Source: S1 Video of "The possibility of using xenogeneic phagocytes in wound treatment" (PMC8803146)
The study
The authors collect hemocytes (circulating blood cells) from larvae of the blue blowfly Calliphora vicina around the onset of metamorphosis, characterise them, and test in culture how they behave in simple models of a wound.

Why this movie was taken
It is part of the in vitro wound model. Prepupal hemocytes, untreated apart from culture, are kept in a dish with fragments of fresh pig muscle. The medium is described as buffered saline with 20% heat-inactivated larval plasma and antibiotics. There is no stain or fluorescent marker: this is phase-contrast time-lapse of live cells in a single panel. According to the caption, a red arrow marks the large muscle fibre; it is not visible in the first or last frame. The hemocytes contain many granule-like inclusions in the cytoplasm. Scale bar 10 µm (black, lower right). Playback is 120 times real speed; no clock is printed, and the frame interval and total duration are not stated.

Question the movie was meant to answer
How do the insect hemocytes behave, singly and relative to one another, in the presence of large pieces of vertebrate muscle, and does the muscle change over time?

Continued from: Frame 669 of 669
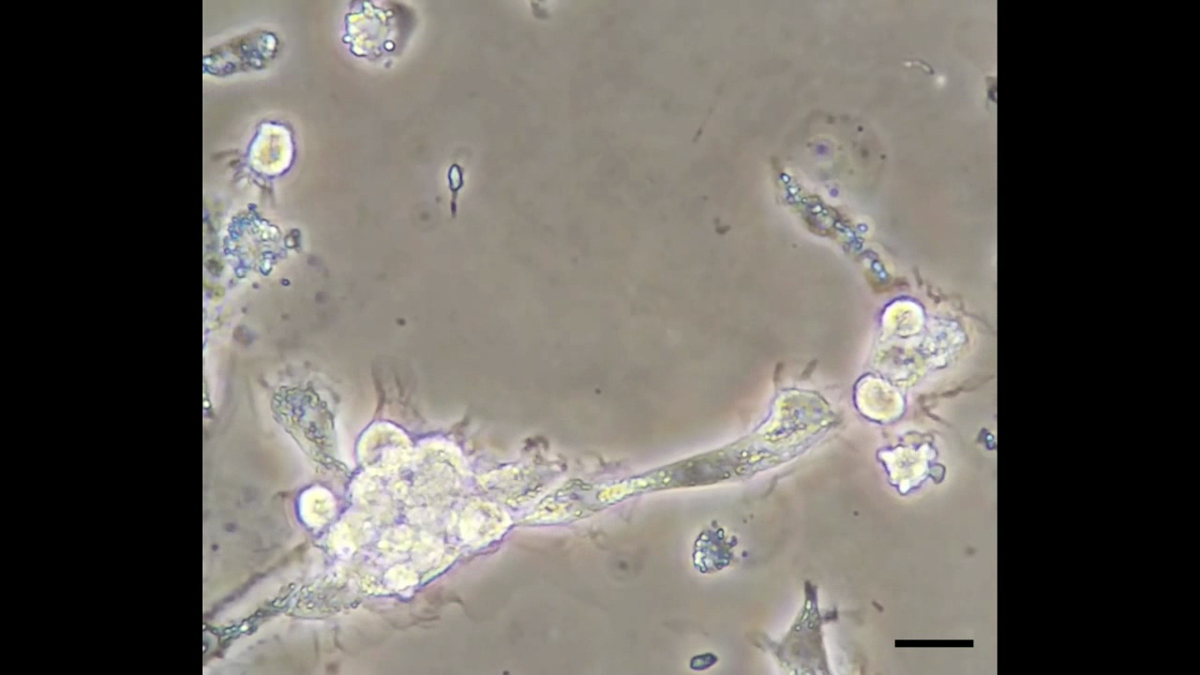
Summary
Blowfly hemocytes work here as adhesive, contractile phagocytes: they spread on the dish, muscle and each other, then pull, probably with actomyosin. Times are frame numbers; at ordinary playback rates the movie spans roughly 45–55 minutes. From frames 1 to 169 they grip the pig muscle at several points, turning, bending and partly splitting it, while cross-striations persist; a beaded piece about 5 µm long separates from its far end by about 150. By about frame 201 they cover the fibre, the small piece is out of sight, and no striated fibre reappears. The mass then cycles between loose spreading and tight packing (loose by 237, compact by 281, spreading by 341 and 485) while neighbours are drawn in, most clearly at 281–315 and 341–427. Chains snap and recoil at 427–485, showing stored tension. Some lone cells meanwhile balloon or fall apart (from about 189 and 251). By frame 669 scattered cells have given way to a compact aggregate pulling against an anchored arm, plus a smaller side group and isolated cells. Local adhesion plus contraction explains most of this; chemotaxis is not required, though not excluded.

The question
The movie answers it partly. Singly, hemocytes spread, round up, extend processes, bleb or crawl; one apparently travels about 80 µm late on, nearing the aggregate and then passing it by. Together, they link into chains and contract into clusters (frames 315, 451, 669). The muscle clearly changes mechanically: it is gently curved with frayed ends in frame 1, bent and opened into strands by 147, and hidden after about 201. Tearing and covering are visible, and hemocytes are known to break larval muscle into fragments in Drosophila pupae [PMC12393715]. The torn piece and a loose dark rod, probably a myofibril, vanish against or between cells (by 191 and 229), which may be uptake but could be covering. Digestion and true encapsulation of the fibre are not shown, because its fate is concealed. Recruitment to muscle is also unproven: most incoming cells already had contacts, a side group formed without visible muscle, and this movie has no muscle-free control. In cricket hemocytes, cultures without beads moved but formed no large clusters [PMC6889498], so a target may promote clumping; that comparison is needed here.

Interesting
First, broken chains recoil in opposite directions (427–485), so hemocyte groups carry tension that could gather cells and perhaps draw a wound together. I am confident of the tension, less of myosin as its source. Laser cutting, myosin or Rho-kinase inhibitors and traction-force microscopy would test it, with and without muscle.

Second, hemocytes seem to die in two ways. Some swell a clear, granule-free bulge in which dark specks move (189–243, and a second cell from about 329), and one falls apart (251); these probably lyse, which might release enzymes or signals. Another shrinks to a bright, compact body that a neighbour closes over (397–413), suggesting that hemocytes also clear their own dead. Moderate confidence for lysis, low for engulfment. Propidium iodide, annexin V, a membrane dye and assays of released enzymes would test both.

Third, small dark bodies move among the cells from the start. They slide past hemocytes (49–57), lie along the muscle (167) and change shape (547–611); only one small bead clearly gathers on a stretched cable (567). They may be small hemocytes or anucleate fragments like those described for Calliphora thrombocytoids. The movement and reshaping are clear, but identity is a guess. DNA and membrane dyes, electron microscopy and tracking each body back to its source would test it.

